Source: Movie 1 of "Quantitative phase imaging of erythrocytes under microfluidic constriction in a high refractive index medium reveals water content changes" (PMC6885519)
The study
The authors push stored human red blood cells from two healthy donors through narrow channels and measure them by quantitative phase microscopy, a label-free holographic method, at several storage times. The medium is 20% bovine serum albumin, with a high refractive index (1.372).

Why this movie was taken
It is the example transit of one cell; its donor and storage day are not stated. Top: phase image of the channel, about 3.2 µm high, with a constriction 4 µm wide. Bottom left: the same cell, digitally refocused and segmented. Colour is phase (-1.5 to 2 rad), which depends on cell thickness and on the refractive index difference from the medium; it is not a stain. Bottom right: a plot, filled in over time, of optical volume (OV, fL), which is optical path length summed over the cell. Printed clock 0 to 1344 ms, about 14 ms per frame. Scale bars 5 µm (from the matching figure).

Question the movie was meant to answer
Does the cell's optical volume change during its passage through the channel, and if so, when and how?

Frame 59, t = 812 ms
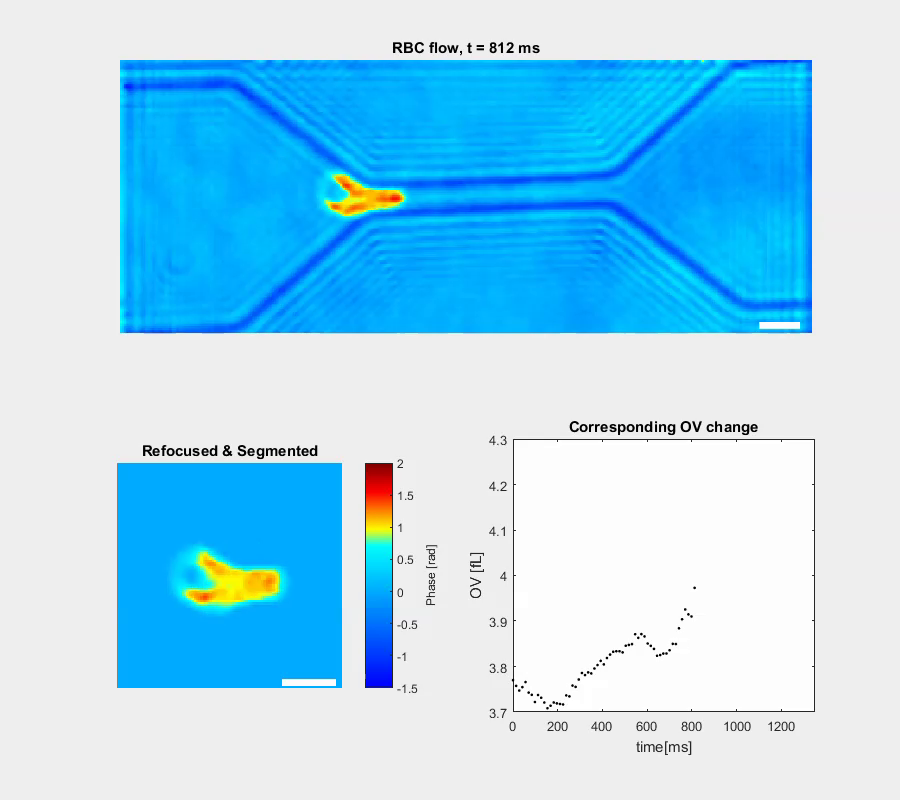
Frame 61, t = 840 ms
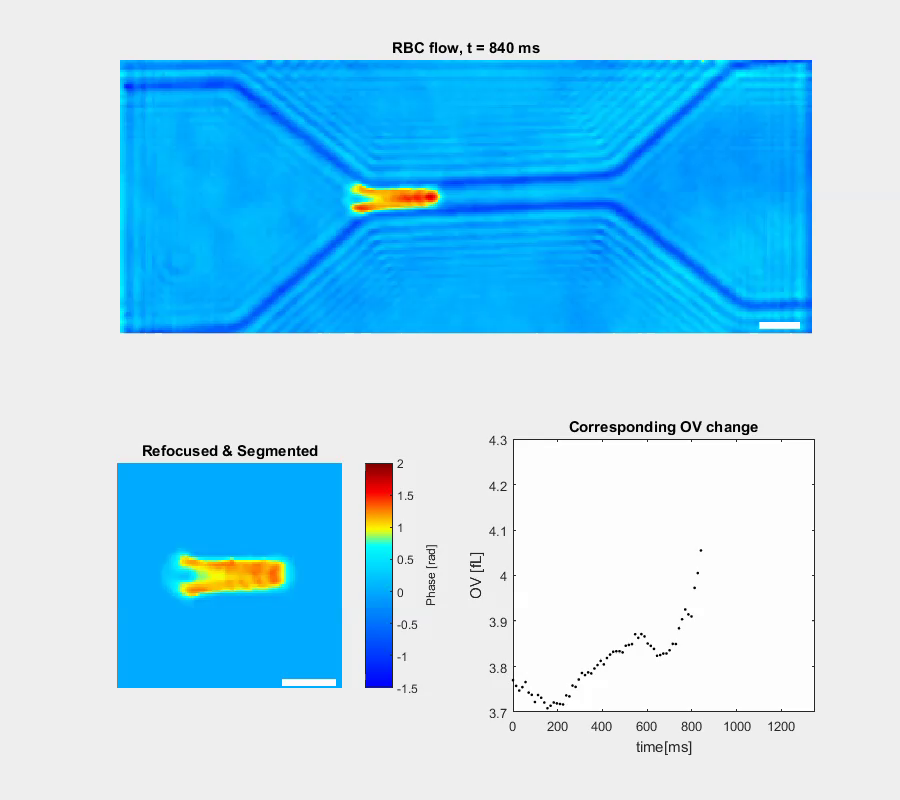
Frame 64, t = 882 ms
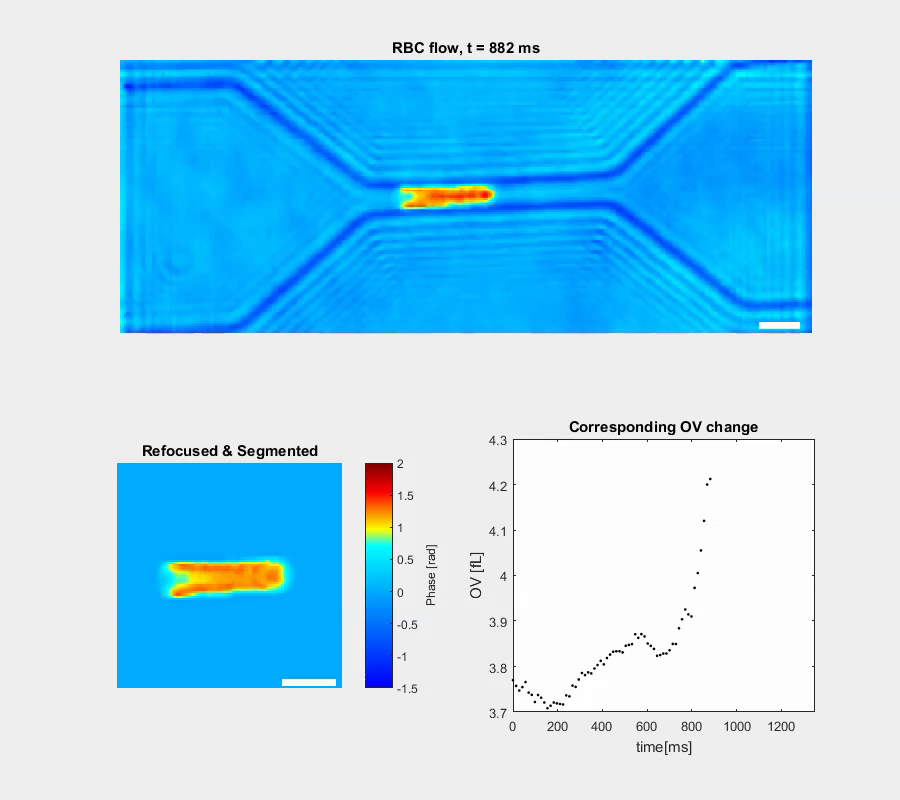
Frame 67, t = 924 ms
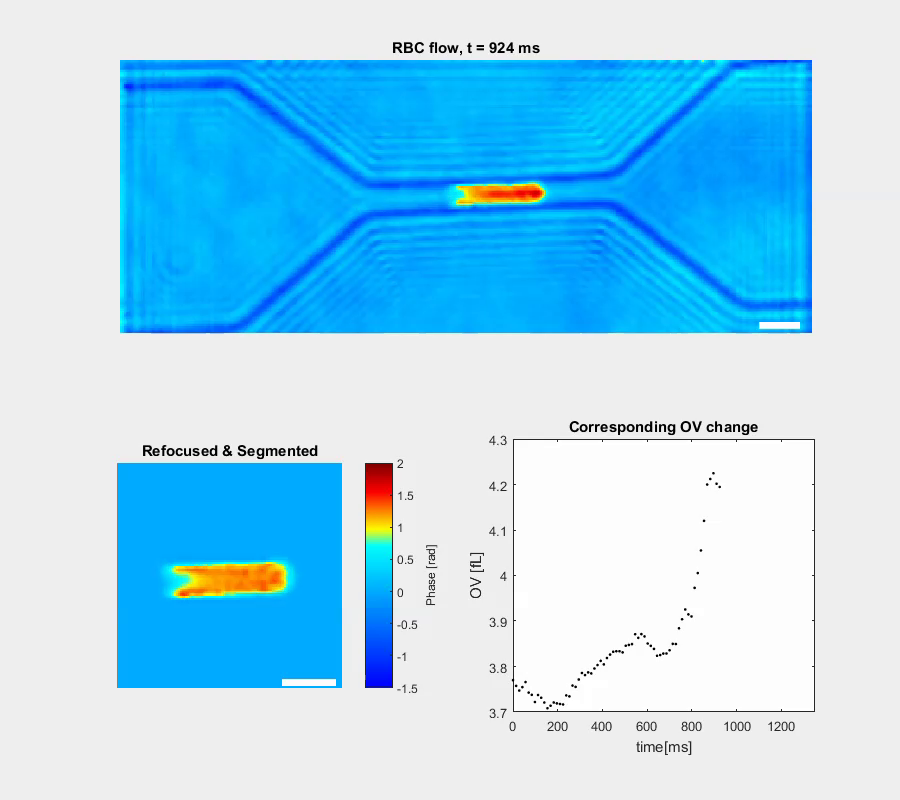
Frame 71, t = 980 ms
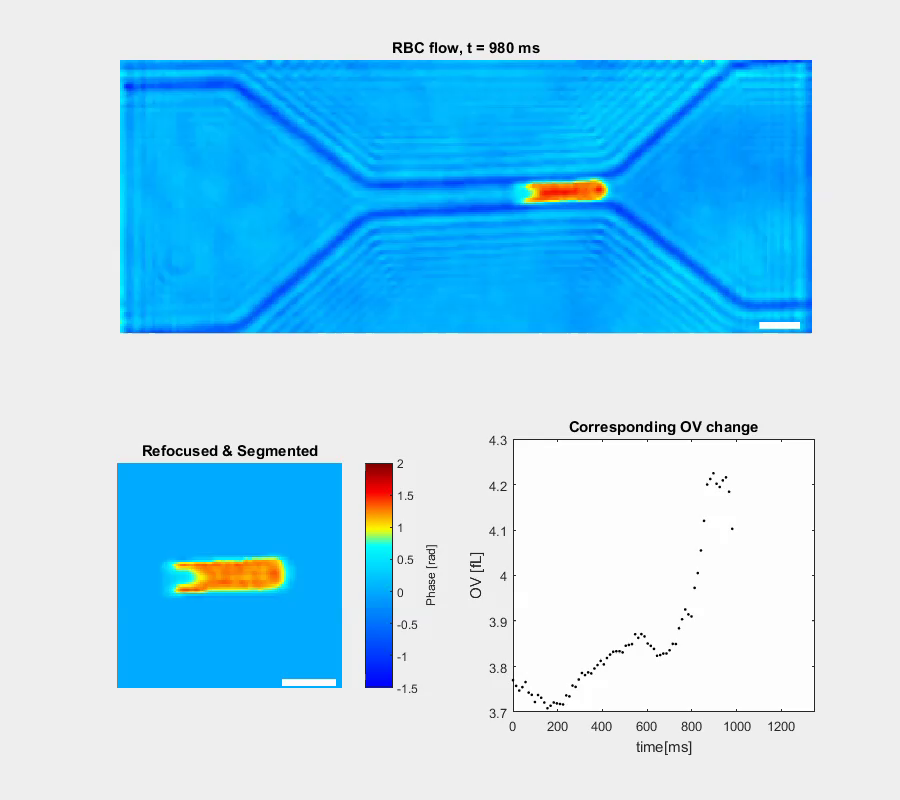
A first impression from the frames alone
Optical volume follows position or confined fraction with little sign of a lag. Seen: on entry, optical volume is about 4.01 fL with roughly 40% of the length still outside. On exit, with a similar share outside, it is about 4.00 fL, and the pre-entry and post-exit levels also agree. Inference: water exchange limited by membrane permeability should trace a loop, lagging on both entry and exit. A nearly closed curve suggests either exchange faster than about 14 ms per frame or an optical quantity set by where the cell lies between the walls. The match rests on one pair of points, and the early drop at the exit shows that confined fraction is not the only variable.

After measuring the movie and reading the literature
One cell's optical signal follows confinement without delay
In the one red cell filmed, the optical signal rises and falls with how much of the cell is inside the narrow channel, with no measurable delay, which is hard to square with water slowly crossing the membrane; an optical effect of the channel walls is a possible but untested cause.

Limits first: this is one cell, with one entry and one exit, and no test that separates the causes can be run on this file. The lack of delay is measured; the cause is inferred.

A stored red cell is carried through a 4 um slot while its optical volume (OV) is recorded. The authors read the rise as water pressed out through the membrane. The first reader noticed that OV seemed to depend on how much of the cell was inside, but had one pair of points.

I digitised the plot, confirmed it from the pictures (r = 0.998), and tracked the cell against the slot's mouths. By length inside, entry and exit agree at 9 of 9 levels within 0.022 fL; the mean difference is 0.001, SD 0.013, of a 0.36 fL rise. A 1 um error on each mouth allows about 0.05 fL, so any lag is below about 7 ms. Some results cut the other way: weighting by OV inside gives a small lag-like offset at 9 of 9 levels; OV starts rising before entry and falling just before the cell leaves; against projected area the curve is open. OV also drifts by 40% of the squeeze effect before the cell overlaps a wall, so the baseline is not fixed.

Can water do this? Human red cells shrink osmotically with a time constant near 160 ms at 15 C, which would open a 0.2 fL loop that my test would see. The rise needs 9-10 fL of water, about what the authors' own 100 mOsm step implies, and roughly 0.36 MPa of drive against an estimated viscous drop of tens of Pa. Full-size exchange is very unlikely for this cell; a small share is possible.

What else? Lost dim pixels are excluded. A light-propagation model with a cell of constant content between high-index walls gives an apparent rise of about 2-12% in 6 of 10 width and focus settings, and fails or reverses in 4. Index-matched walls give 1-3% with an equally good correlation, so only size favours the walls. The model's plateau is uneven, it lacks the early drift, and it cannot reach the 38% of some of the paper's 472 cells, all of which were positive. Wall optics is my best single cause at about even odds.

The paper plots the time course (Fig. 2b) but in the text I read never tests lag, pressure or walls. Figs 1, 3 and 5 were not opened. That mismatched walls disturb phase measurements is known (PMC7915968); what is new is the lag limit for one cell. A fixed cell or bead through the same slot would decide it.

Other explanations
1. Water out and back through the membrane, full size (authors): ~8%. For: stationary-cell osmolarity series shows OV responds to water; all-positive rise; mean dOV_PP up to 6.2% with cells from -13.6 to +16.7%, so many cells do not return to baseline, which a pure position effect does not explain. Against: no lag, pressure and flux budget. A partial share is not excluded.
2. Shape, NA and focus without walls: ~13% as main cause. For: index-matched model 1-3% and well correlated. Against: too small; projected area gives an open curve.
3. Background or refocus error varying with position: ~17% as main cause, and likely for the pre-contact drift; a mean offset of ~0.067 rad over 50 um2 would equal 0.36 fL (inference). Against: flat plateau over ~13 um of travel.
4. Segmentation cutting the dim rim: ~3%; unsegmented OV rises as much.
5. Colour/display: <2%; inversion matches the plot and peaks stay below 2 rad.
6. Exchange faster than a frame: ~2%; needs about 20 times the published rate.
None of 1-3 was tested by experiment here.

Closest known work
Nearest: PMC6885519 (source, opened): same cell, same curve, read as water loss; no loop test.
Nearest for the cause: PMC7915968 (opened in passages): index mismatch between polymer and medium makes quantitative phase ambiguous near walls, and cells touching walls risk artefacts. Same artefact class; no squeezed red cells, no time course.
PMC3869693 (opened in passages): human red-cell water permeability, used as the clock; no constriction.
PMC6190292 (opened in passages): red cells held in a constriction darken and shorten over seconds to 5 min; differs, because there the signal changes with time under load (bright field).
PMC7644884 (opened in passages): states cytoskeleton is not strong enough to expel much water against an osmotic gradient; other cells.
PMC8465484 (opened in passages): same group, later; my search words found nothing on this OV rise.
Gambhire et al. (cited by source): not opened.
LEFT AS NEW: only the entry/exit comparison and the lag limit for this one cell, and applying known permeability and wall optics to it.

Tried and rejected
Standard jet colour map failed against the printed bar (0 rad read as about -0.48), replaced by the bar itself. First wall trace locked onto fringes, redone. Top-panel OV after exit was first too low because the slow cell was in its own background; distant-frame backgrounds fixed it. Segmentation loss as the cause: rejected. Projected area as the controlling variable: rejected, open loop. Capsule model first, then movie shapes in traced geometry with index-matched walls as control. The lag test does see loops in synthetic lagged curves. The fit's mouth offset (~ -1.5 um) was free. Could not be run: speed dependence, stopped cell, other cells, fixed cell or bead, low-index walls, real residual focus.

